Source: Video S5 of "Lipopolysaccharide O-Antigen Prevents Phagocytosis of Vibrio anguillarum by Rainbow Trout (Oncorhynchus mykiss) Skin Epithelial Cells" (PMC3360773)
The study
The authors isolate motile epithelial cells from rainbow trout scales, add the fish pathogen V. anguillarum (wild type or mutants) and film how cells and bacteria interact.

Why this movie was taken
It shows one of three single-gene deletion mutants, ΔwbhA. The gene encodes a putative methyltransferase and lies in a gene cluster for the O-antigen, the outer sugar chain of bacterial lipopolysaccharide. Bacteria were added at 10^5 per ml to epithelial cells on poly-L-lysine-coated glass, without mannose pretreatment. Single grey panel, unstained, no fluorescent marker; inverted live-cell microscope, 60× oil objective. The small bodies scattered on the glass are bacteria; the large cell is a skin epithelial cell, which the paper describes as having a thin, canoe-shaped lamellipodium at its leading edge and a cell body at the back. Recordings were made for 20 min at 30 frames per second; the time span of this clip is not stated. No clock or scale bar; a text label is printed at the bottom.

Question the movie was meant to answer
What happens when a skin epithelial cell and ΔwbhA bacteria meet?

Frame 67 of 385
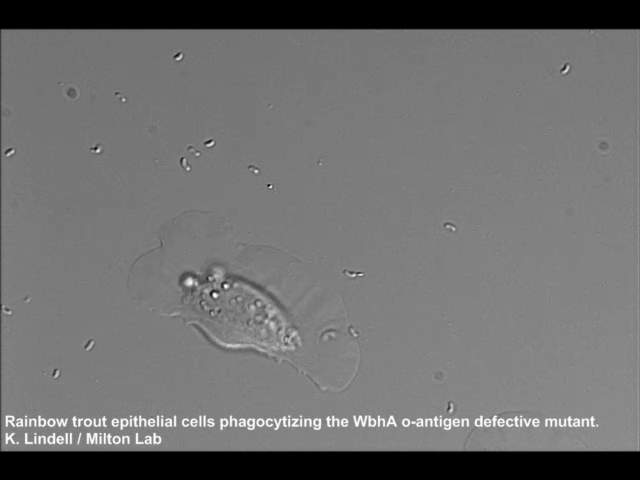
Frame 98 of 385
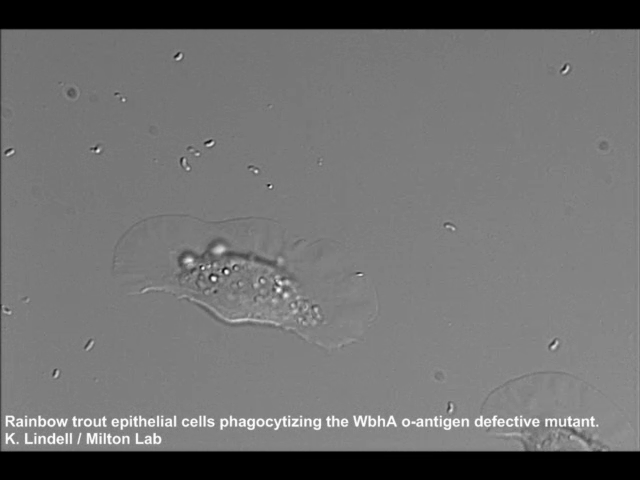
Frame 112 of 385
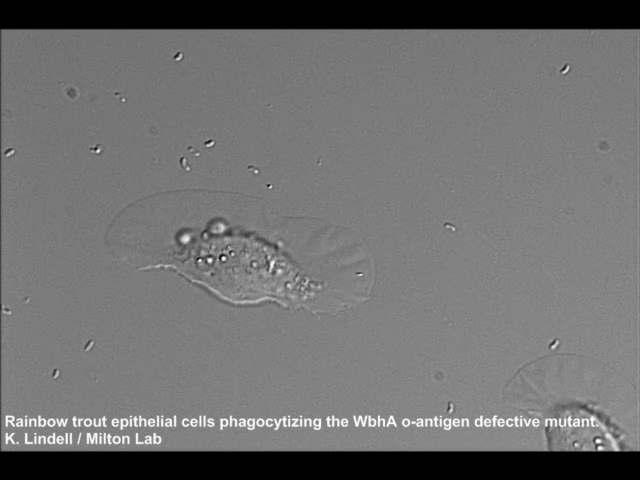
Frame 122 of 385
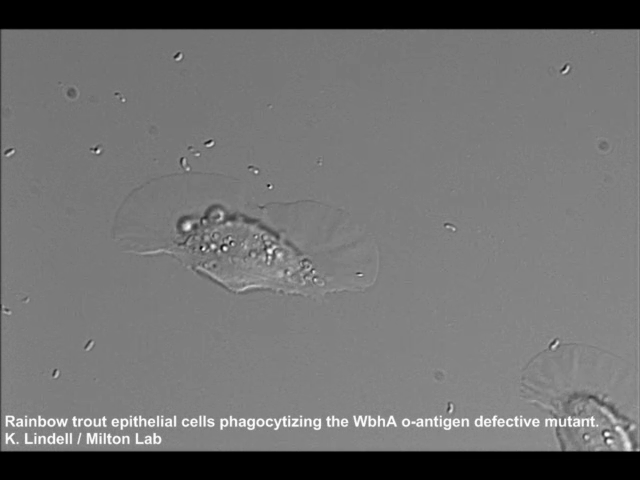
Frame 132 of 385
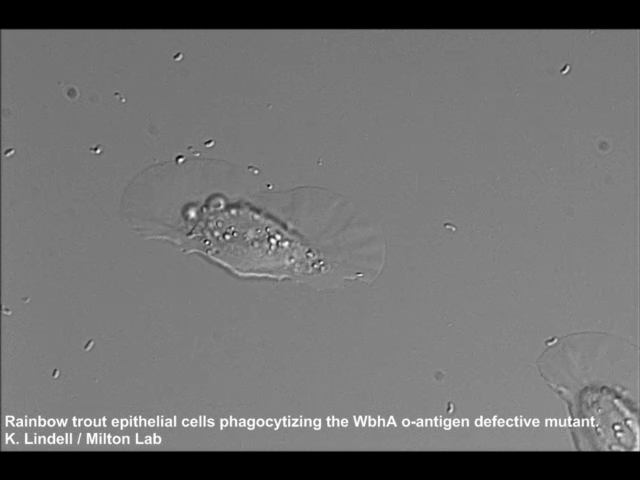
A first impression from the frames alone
The unexplained body on the shoulder may be the first bacterium, whose fate the notes lost. Seen: the first contacted rod is recovered under returning membrane, appears as a blurred body drifting toward this shoulder by frames 66-67, then fades. The sampled frames at 77 and 88 show no distinct body there. By frame 98 a small body sits on the same shoulder and then rides with the cell. Inference: it could be the first rod, end-on or in a compartment, which would make it one of the longest retained cargoes. The notes left it as a vesicle or older cargo. Continuity across the fade is not shown.

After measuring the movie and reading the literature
The shoulder speck is probably the first bacterium
Followed frame by frame, the small body on one fish skin cell's shoulder does not fade and reappear but is there from just after the first captured bacterium reaches that area, so it is probably that bacterium, although one frame of its path is missing and a faint speck was already on the cell's edge nearby.

Two tests did not come out clean. The rod's path to the shoulder has one missing frame (48). And a faint spot was already on the rim at frames 44-48, near but not at the landing point; traced backward from frame 98, the tracker follows that spot and not the rod. A membrane fold gave peaks as strong a little earlier, so the spot itself is uncertain. A third test, inside/outside staining, cannot be run on this movie.

The first reader saw the rod fade at 66-67, found no body at 77 and 88, and picked one up at 98. That gap is not real. The first rod sits on the glass until frame 40, blurs as membrane returns, and moves quickly to and fro until 47. At 49 a bright spot lies against the body's dark rim, and from 50 a body is visible in the distinct frames up to 98, including 77 and 87-89. Contrast along the rim rose from a maximum of 4.1 before contact to medians of 4.1, 5.8 and 8.9 (f49-63, f64-75, f76-100); the rest of the rim stayed at 2.4. The first stretch is weak: 7 of 15 frames exceed the earlier maximum. The body nearly vanishes at 122-127, recovers in place, and joins flank granules about 214-227.

Is it the bacterium? Probably, about 60%, in this one case. Another rod in the same cell makes the same journey with no gap, docks at 156 and stays as an oblong rim body through 200. The shoulder body is about a rod length at first. Against this, blebs swell on this cell without seen contact, and the wild-type cell of S1 carries a similar rim body throughout. A rod docking beside a small nub would fit all of it.

What is seen is position and persistence. Identity is inferred; uptake and its mechanism are untested. The body stays outside the dark rim for about 160 frames, and docked cannot be told from engulfed, a caution also raised in salmon keratocytes.

The source paper already reports attachment, movement along the lamellipodium to the cell body, and internalisation for these mutants, without ΔwbhA movie frames. The event is an instance of that. A hop followed by long docking would be extra, but only 2 of 5 rods looked at hop; 2 approach gradually and 1 is lost.

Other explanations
1. A nub, vesicle or bleb already on the rim that brightened by itself, the rod having left unseen: about 30%. For: the faint spot at f44-48, continuous with the later body and chosen by the backward tracker; a rim bleb that swells on the same cell's front left; weaker rim spots drifting in parallel at arc 16-26, f53-69; a lasting rim body in wild-type S1. Against: it strengthens just as the rod arrives, has rod-like length in f50-57, and a witnessed rod makes a similar body.
2. Rod plus nub: the rod docked beside a nub and the two became one lump by f60. About 35%, counted within the 60%. For: two lobes about 7 px apart at f51-53.
3. Another bacterium: about 5%. The body is visible before the second rod is lost at f63-64; a later contribution is not excluded.
4. Older cargo from inside the cell body: about 4%; no outward movement seen f20-49.
5. Noise or compression: about 1%.

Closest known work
Nearest: PMC3360773 (opened). Same event class, capture at the lamellipodium and movement to the cell body. Left as new: only the history of one rod in S5, and its possible long stay on the rim.
PMC5299216 (opened, passages): objects bound to the lamellipodial surface move first randomly and then rearward with actin flow; beads on fibroblasts, no uptake.
PMC12748573 (opened, passages): salmon keratocytes and Moritella viscosa; bacteria frequent at cell edges, internalised fraction 18% at 4 h, about 54% at 28 h; warns that tightly apposed bacteria can be misassigned as internal; 10-min sampling.
PMC12462119 (opened, passages): bacteria in lysosomes of salmon keratocytes, internalised in 3-6 h; no rod tracking.
PMC3791455 (abstract only): macrophages lift surface-bound E. coli with a lamellipodium pushed underneath.
PMC12582641 (abstract only): keratocyte cell body rotation.

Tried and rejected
First rim trace stopped on an error; the second hugged the inner side of the dark rim and its z-scores were noisy, 1.5-7 after f49, so the rim was refitted. Shape descriptors did not separate rod from vesicle. Second rod as origin rejected, because the body precedes its loss. The blurred kidney-shaped body on the right flank, f63-84, is a different object from the flank pair and may be what the first reader saw at 66-67 (inference). Wild-type S1 does not serve as a negative control. Not done: per-rod tracking in S2-S4.

